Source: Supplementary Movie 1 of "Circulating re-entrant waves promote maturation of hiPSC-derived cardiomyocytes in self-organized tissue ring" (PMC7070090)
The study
The authors plate hiPSC-derived cardiomyocytes (line 253G1) in a silicone (PDMS) well with a central pillar. The cells gather around the pillar into a closed tissue ring within about 2 days. The authors study the ring's electrical and calcium activity, model it mathematically, and ask how activity relates to cell maturity.

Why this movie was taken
It is part of the basic description of activity in the ring. It contains phase contrast and fluorescence images of one ring, without external stimulation mentioned. The cells express the calcium sensor GCaMP3 (green, brighter when calcium rises). The methods give 30 frames per second for calcium imaging; a slowed-down episode was inserted, so playback speed may change. Overall brightness may also differ between parts of the file for display reasons. The pillar is usually 3 mm wide, but pillar size, culture day and scale are not stated for this movie.

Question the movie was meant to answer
How is calcium activity distributed around the ring, and how does it change over time?

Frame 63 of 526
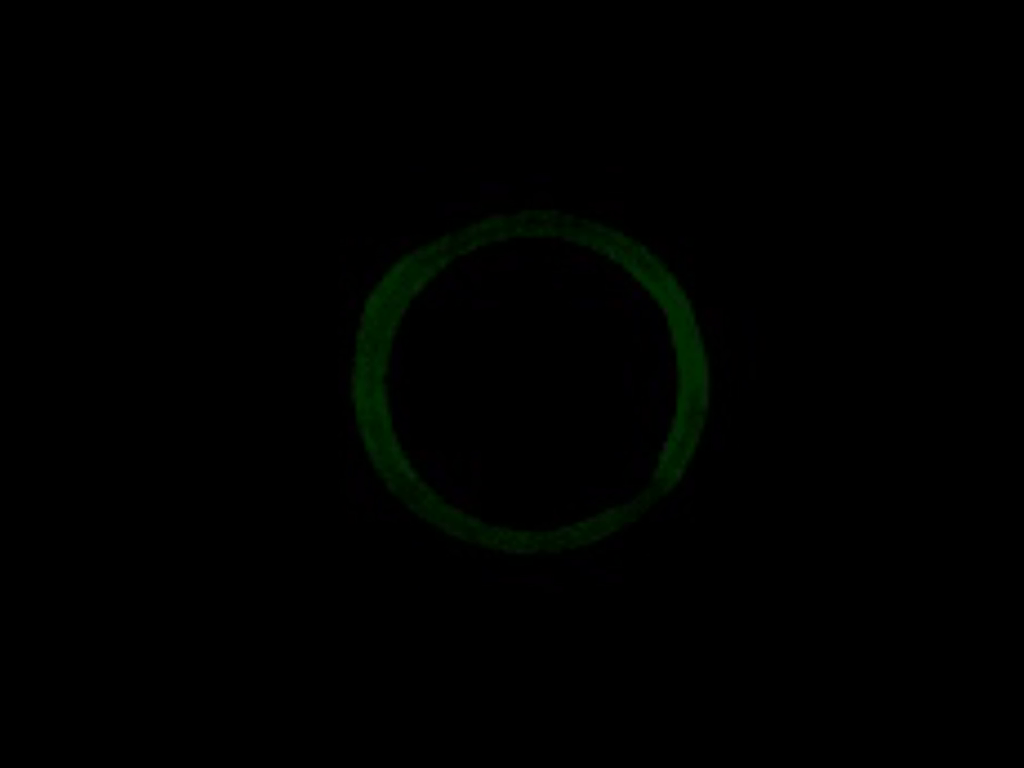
The cardiomyocytes have joined into a closed, continuous band of tissue, which gives excitation an endless path with no edge at which a wave must die. In cardiac muscle generally, an action potential opens L-type calcium channels, the entering calcium triggers further release from the sarcoplasmic reticulum, and current through gap junctions excites the next cells; SERCA and the sodium-calcium exchanger then clear the calcium. hiPSC-derived cardiomyocytes often fire spontaneously, so a ring like this could be driven by a local pacemaker, whose two wavefronts would meet and annihilate on the far side, or by a wave that keeps circulating because the tissue ahead has recovered before it returns. GCaMP3 follows the calcium, more slowly than the voltage, and the movie asks which pattern the ring adopts.

The whole picture is still fading in from black, so the overall dimness says nothing about diastolic calcium; only differences along the ring can be read. Cells on the two opposite flanks show more GCaMP3 signal than those between them. Thicker tissue or more sensor could contribute, but two active waves would look the same. One frame shows neither a wave nor its direction; what matters next is whether the bright arcs move or stay put.

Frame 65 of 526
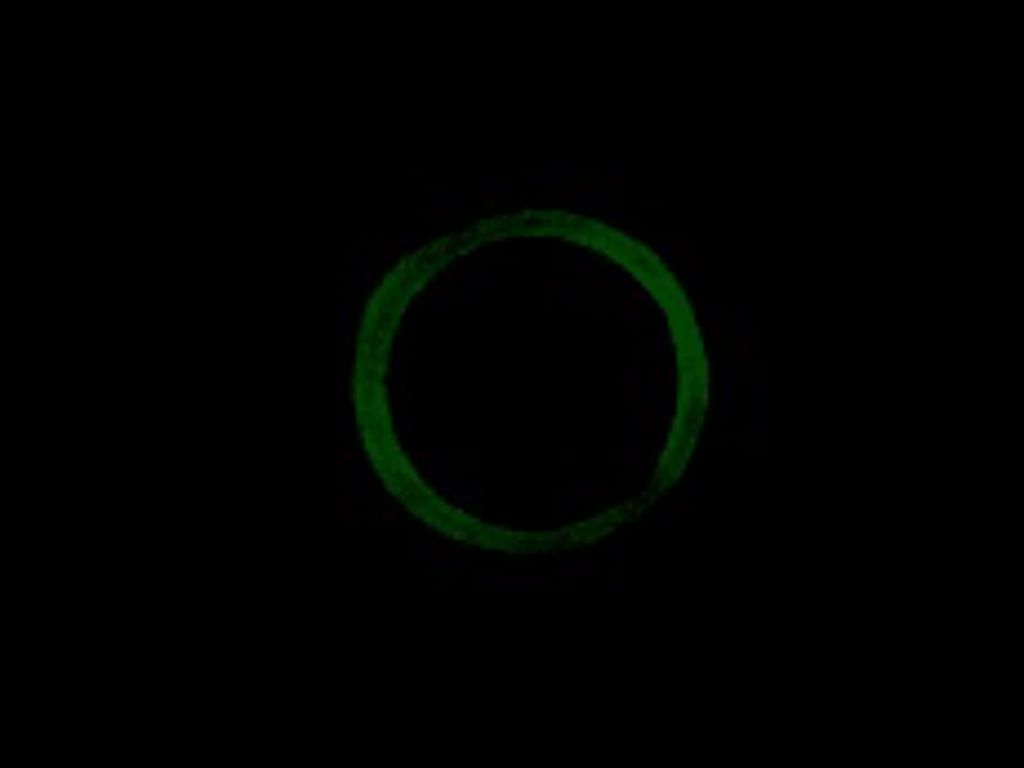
The ring now appears to carry two calcium waves, on opposite sides and travelling the same way round, anticlockwise as viewed. On one side GCaMP3 brightening advances from the right flank toward the top; on the other it shifts from the left flank toward the bottom. Behind each, at the lower right and upper left, the cells lag relative to their neighbours, as expected where calcium is being cleared. The whole ring is brightening in a display fade-in, so these relative shifts are the evidence, and they show that the bright arcs are at least partly active waves.

A single pacemaker would send fronts in opposite directions to collide; two co-rotating fronts instead favour re-entry, each probably following tissue that recovered after the other. That would require excitation plus recovery to fit within about half the circumference. The waves have moved only about a tenth of the ring, so sustained circulation remains unproven.

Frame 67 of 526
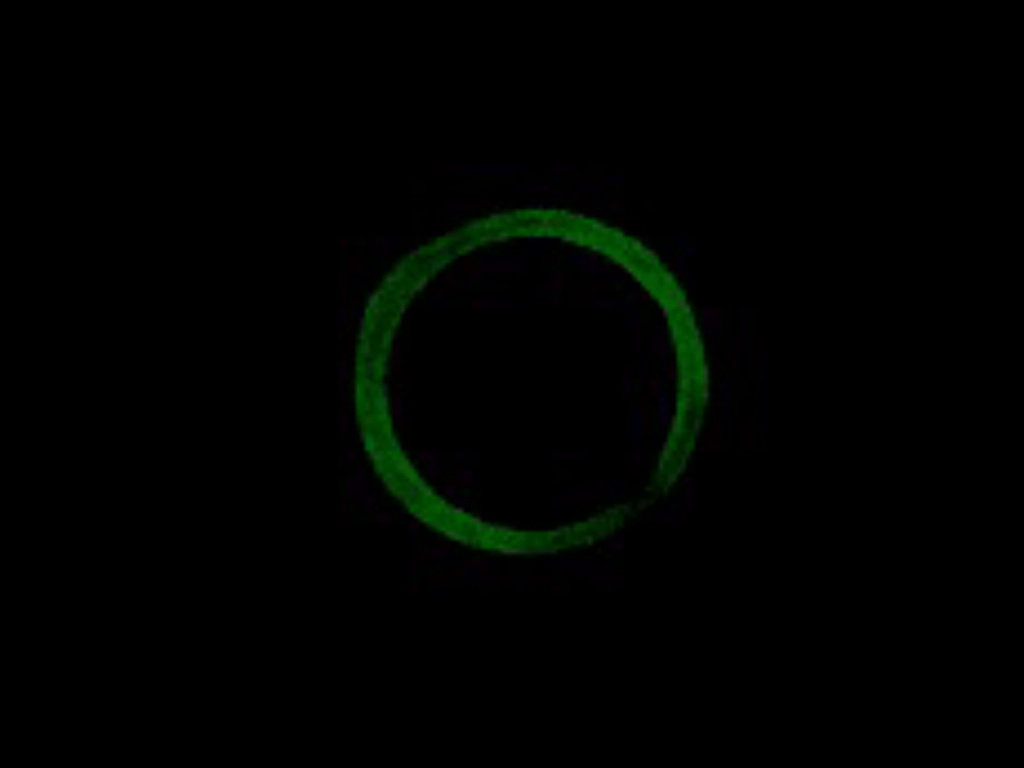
Both calcium waves keep travelling anticlockwise, each moving into cells where calcium was low. GCaMP3 brightening spreads from the top of the ring toward the upper left, while the opposite wave rounds the bottom toward the lower right. The dim stretch ahead of the first wave shifts from the upper left down toward the left flank, and the cells on the lower right flank, behind that wave, stay relatively dim. A display fade could brighten the whole ring but could not move these troughs, so the movement is physiological.

Gap-junction current is probably recruiting each next group of cells, while SERCA and the sodium-calcium exchanger lower calcium behind. The persistent lower-right dimness may partly reflect thinner tissue there.

The matching direction on both sides strengthens the case for paired re-entry over a single pacemaker, but neither wave has yet completed a circuit. Low calcium ahead also does not prove that membrane excitability has recovered.

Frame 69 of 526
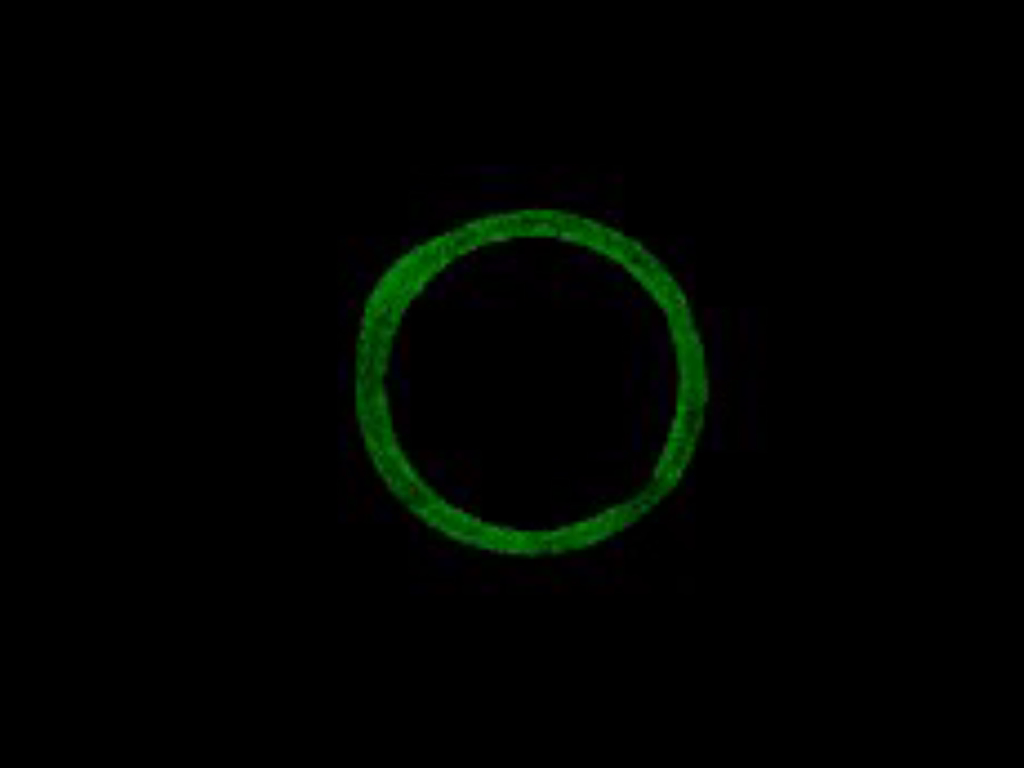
Both calcium waves advance another step anticlockwise, and the cells they pass begin to fall behind. GCaMP3 is now brightest at the upper left, which was among the dimmest tissue a moment ago, while the upper right that led before has lost its lead. On the opposite side, the crest moves from the lower left through the bottom and into the lower right, leaving the lower left relatively dim. A whole-ring display change could not reverse these rankings, so calcium is rising ahead of each wave and probably being cleared behind it.

The lower-right segment brightens about fourfold as the second wave enters, far more than the fade-in adds elsewhere, so much of its earlier dimness was low calcium. It still lags behind the rest of the front, as thin tissue would.

The left flank and the rest of the lower right remain dim, one gap ahead of each wave. Incomplete calcium clearance, slow sensor decay or display brightening could explain the shallow contrast. Paired re-entry remains favoured, but a full circuit is still unseen.

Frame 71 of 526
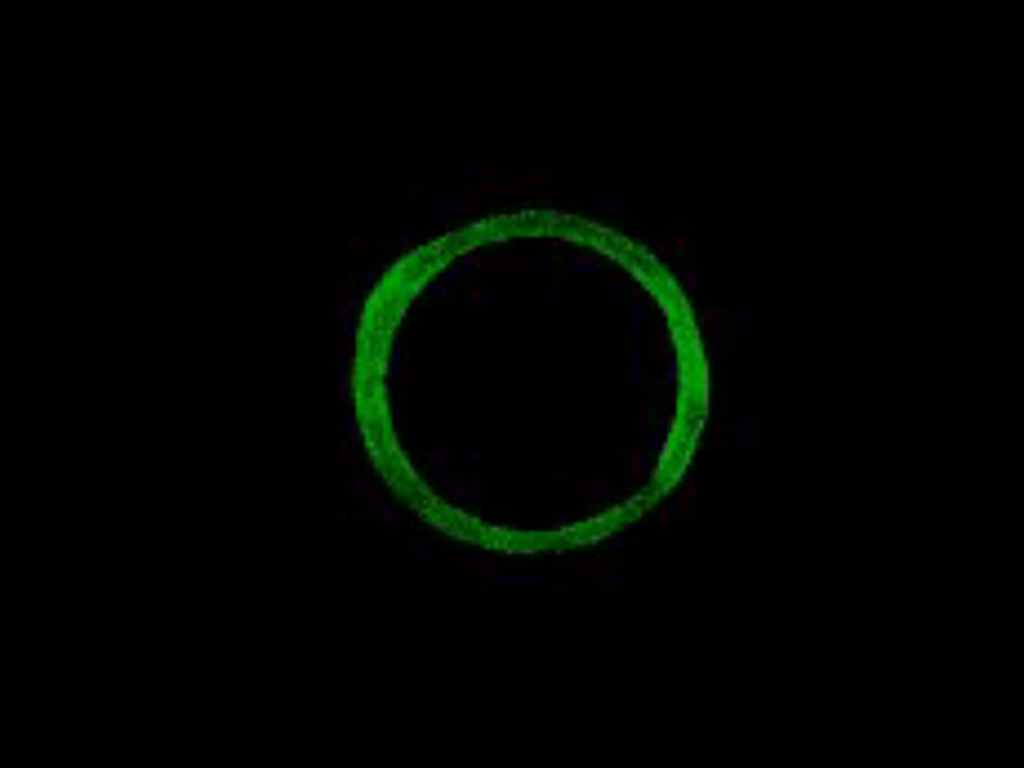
Both calcium waves have advanced anticlockwise again, and the second has re-excited cells that the first was exciting when the ring came into view. GCaMP3 brightens from the lower right strongly into the right flank, one of the two arcs that were high at frame 63; the upper right, still further ahead, has not yet risen beyond the fade-in. Meanwhile, the first wave fills the left flank. Since frame 63 the two crests have therefore nearly exchanged places, each covering a little under half a circuit.

The top and bottom now dim outright while both flanks brighten. That absolute fall cannot come from a display fade-in, so calcium is being cleared behind each wave, probably by SERCA and the sodium-calcium exchanger. Each dim gap is one wave's wake and the other's path: the top lies ahead of the second wave, the lower left and bottom ahead of the first.

The right flank's renewed rise shows that its cells recovered enough to respond within about half a rotation, which strengthens paired re-entry. One wave completing a full circuit remains unseen, and uncertain playback speed prevents a firm rate.

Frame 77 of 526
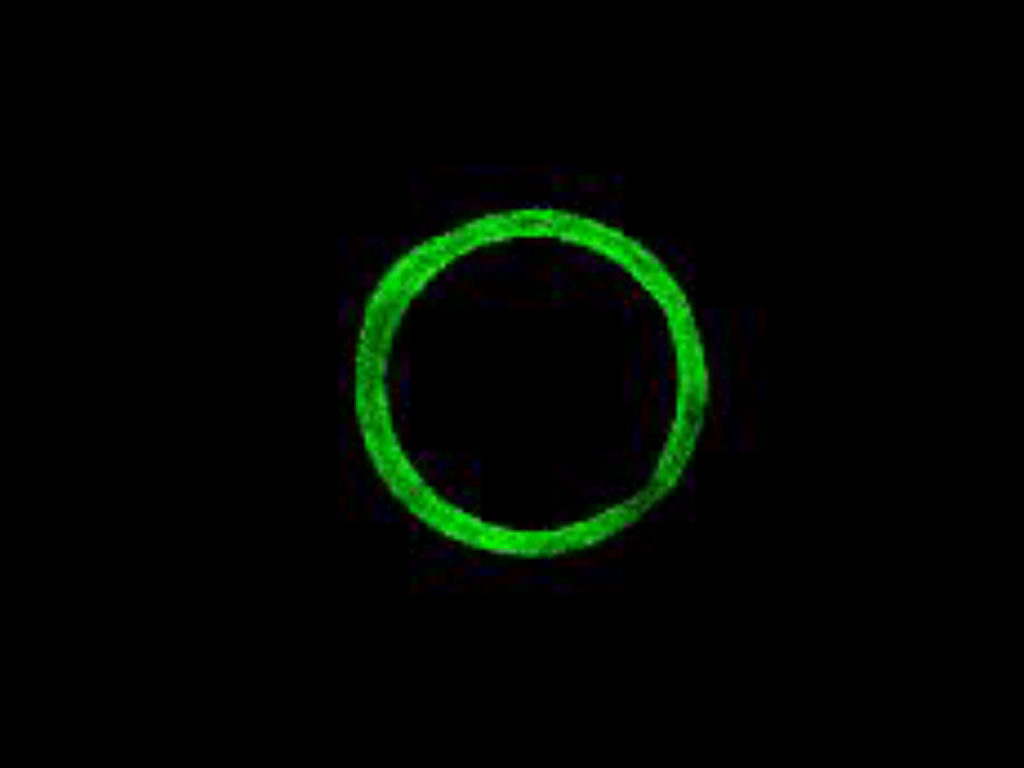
Both waves keep circulating anticlockwise, and the upper-left cells now complete a calcium fall and rise. They dim after the first wave leaves for the lower left and bottom, then brighten as the second arrives from the right flank through the upper right and top. One group of cells thus responds to two successive waves, the strongest local evidence yet for paired re-entry. Each wave has covered roughly three quarters of the ring since its motion became clear, so a full circuit is close but not yet shown.

The activity pattern resembles that of frame 69 with the waves' places swapped, suggesting about eight movie frames per local activation; uncertain playback speed prevents a rate. Overall brightening may still be display-related.

The left flank and lower right are the dim gaps now. The narrow lower-right cells dim in the second wave's wake and await the first. That wake shows calcium being cleared there, although sparse tissue may deepen the dimness. The second wave's earlier passage shows that this segment can conduct.

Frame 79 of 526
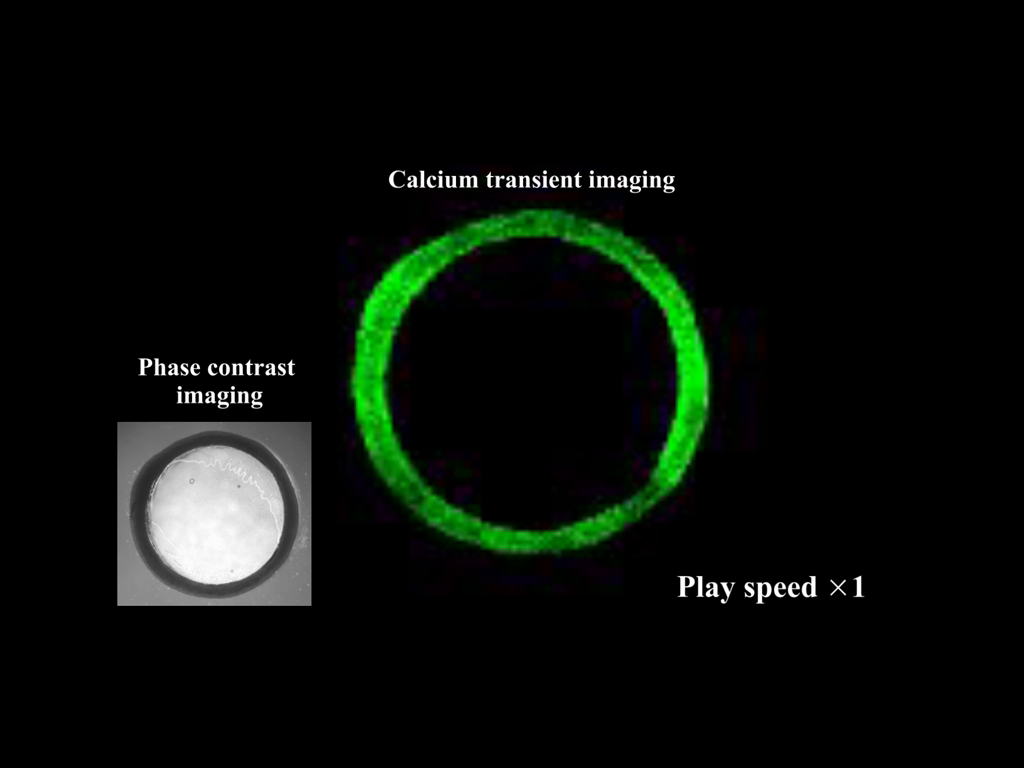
Both calcium waves move on anticlockwise. The first spreads from the bottom through the narrow lower-right tissue, up the right flank and toward the upper right, while the second leaves the top and fills the left flank. GCaMP3 falls at the top, lower left and bottom, so calcium is being cleared in each wake, and the pattern of frame 71 returns with the waves' places swapped.

Since frame 63 each wave has turned about 340 degrees, so the first is nearly back where it started: almost one full circuit, with two activations of each region per circuit. The large step as the labels appear, about 45 degrees in one movie frame, is only slightly more than the largest step already seen without them. It therefore probably reflects uneven sampling of the recording, and a cut is unlikely.

Phase contrast shows a closed, dense band, the anatomical circuit that paired re-entry needs. The narrow segment's brightening confirms that it is excitable, so it probably does not block conduction. The ×1 label suggests real-time playback, but without the file's frame rate the beating rate stays unknown.

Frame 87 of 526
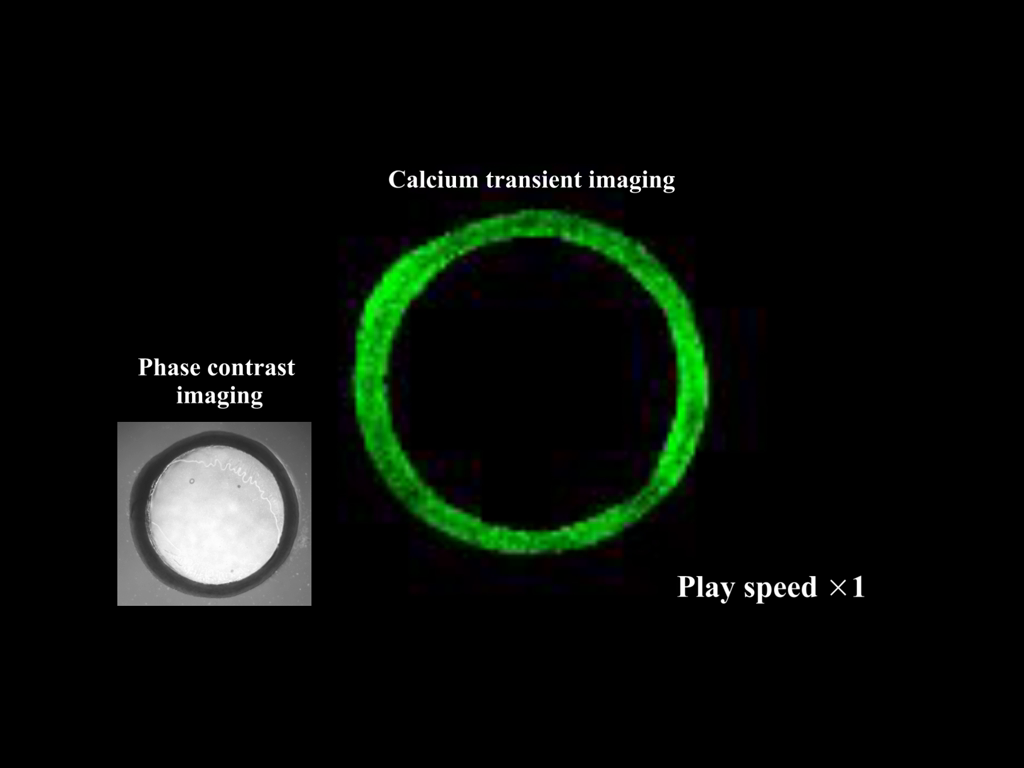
Each calcium wave travels nearly another half circuit anticlockwise and replaces the other, so every region is re-excited about once. The first wave runs from the right flank through the upper right and top to the upper left. The second descends the left flank, rounds the bottom and enters the lower right. GCaMP3 in the left flank falls and then rises again, as calcium is cleared, probably by SERCA and sodium-calcium exchange, before the next wave triggers new release.

The frame-79 pattern all but returns after eight frames: each wave has turned about 166 degrees, so the local cycle is slightly longer than eight. Together with the earlier travel, each wave has now completed more than a full circuit. A pacemaker with one-way block could also drive waves in one direction, but no fixed starting site appears, so paired re-entry remains the better explanation.

The narrow lower-right tissue dims strongly and then brightens as the second wave enters, with no obvious block. Every fifth movie frame or so advances by more than one step, as if about six recorded images were squeezed into five. At 30 recorded images per second and real-time playback, local activation would then be near 3 Hz, though neither rate is confirmed for this clip.

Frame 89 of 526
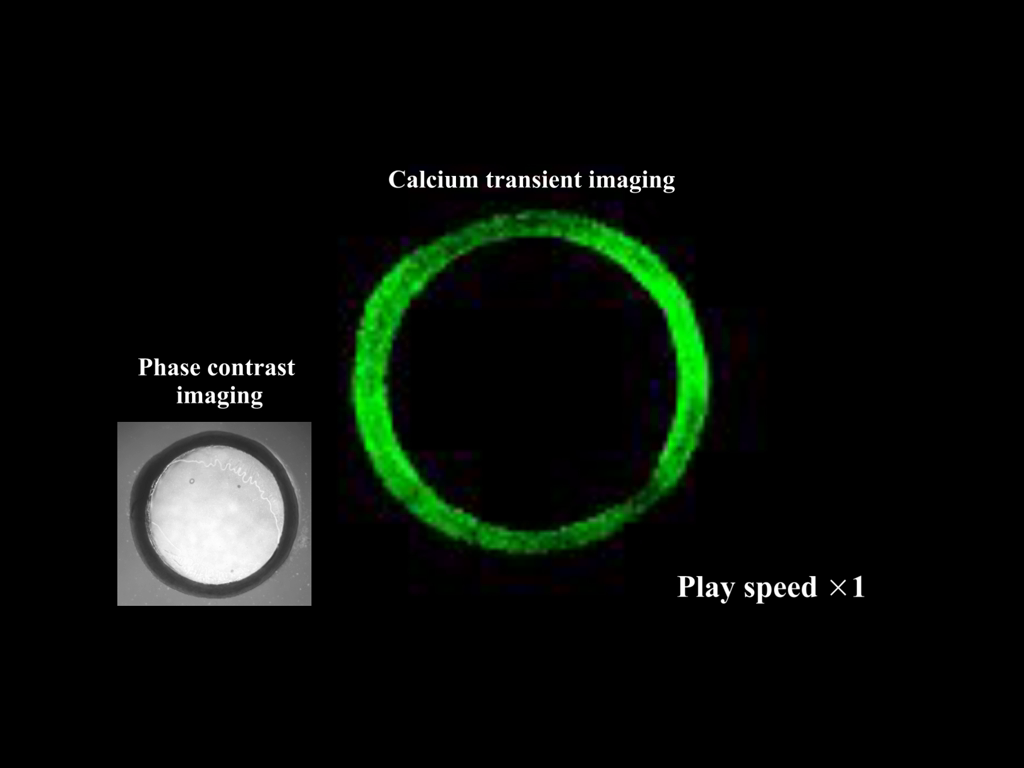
The two calcium waves stay on opposite sides of the ring as they advance anticlockwise by less than a quarter circuit. The first excites cells from the upper left into the left flank and lower left, while the second moves from the lower right up the right flank to the upper right. GCaMP3 falls meanwhile at the upper left, the bottom and the narrow lower-right tissue, where calcium is being cleared. The advance is stepwise and small compared with the spacing between waves, which makes a false direction from sparse sampling unlikely.

The near-even spacing fits stable paired re-entry. In other cardiac tissue, a wave that closes on the one ahead meets partly recovered cells and slows, which tends to restore the spacing; that may be happening here, but this short interval cannot test it. The wakes still fluoresce, which could be calcium left uncleared between waves or baseline sensor signal.

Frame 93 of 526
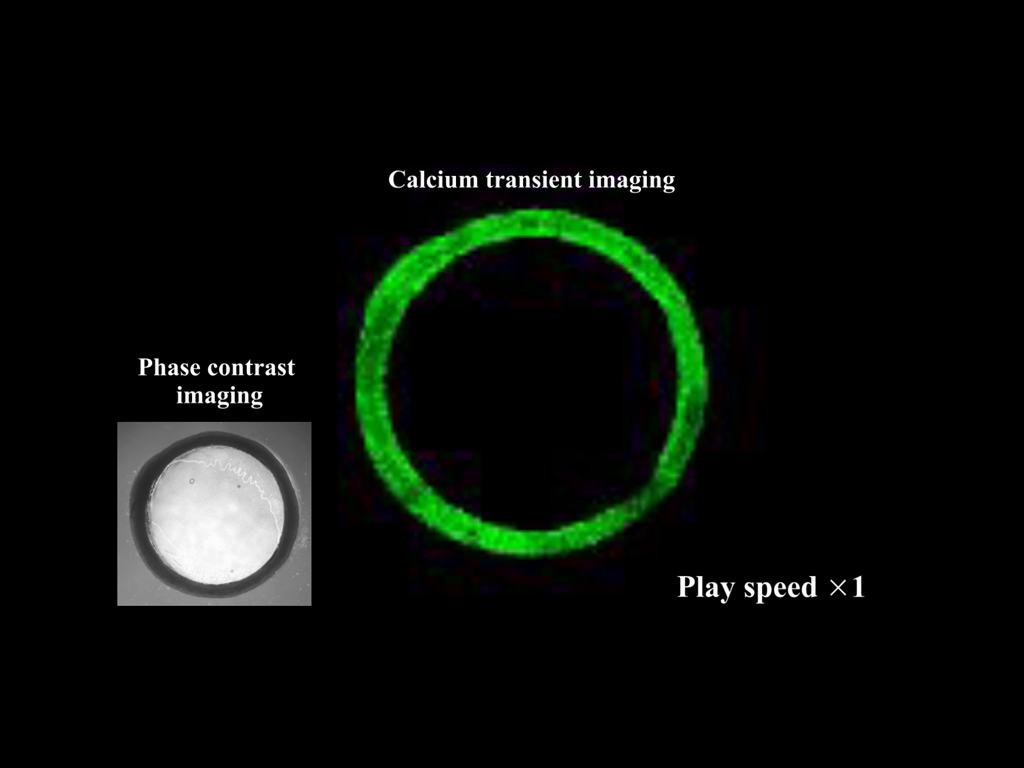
Both calcium waves advance about a quarter circuit anticlockwise in four frames, half of the local cycle, so peaks and troughs trade places. The first moves from the left flank and lower left through the bottom into the narrow lower-right tissue, while the second crosses the top into the upper left. The top and upper left brighten as the left and right flanks dim.

At the upper left, the lowest GCaMP3 sits just ahead of the second front. On the front's side the signal rises steeply, while in the first wave's wake it changes gradually. That asymmetry fits fast release from the sarcoplasmic reticulum and slower clearance, with sensor lag possibly lengthening the tail, and it independently supports the direction of travel. Cells are thus recruited near their calcium minimum.

The trough becomes shallower on reaching the left flank, perhaps because tissue there is thicker or retains calcium. Both waves cover similar arcs without visible block, consistent with continued paired re-entry.

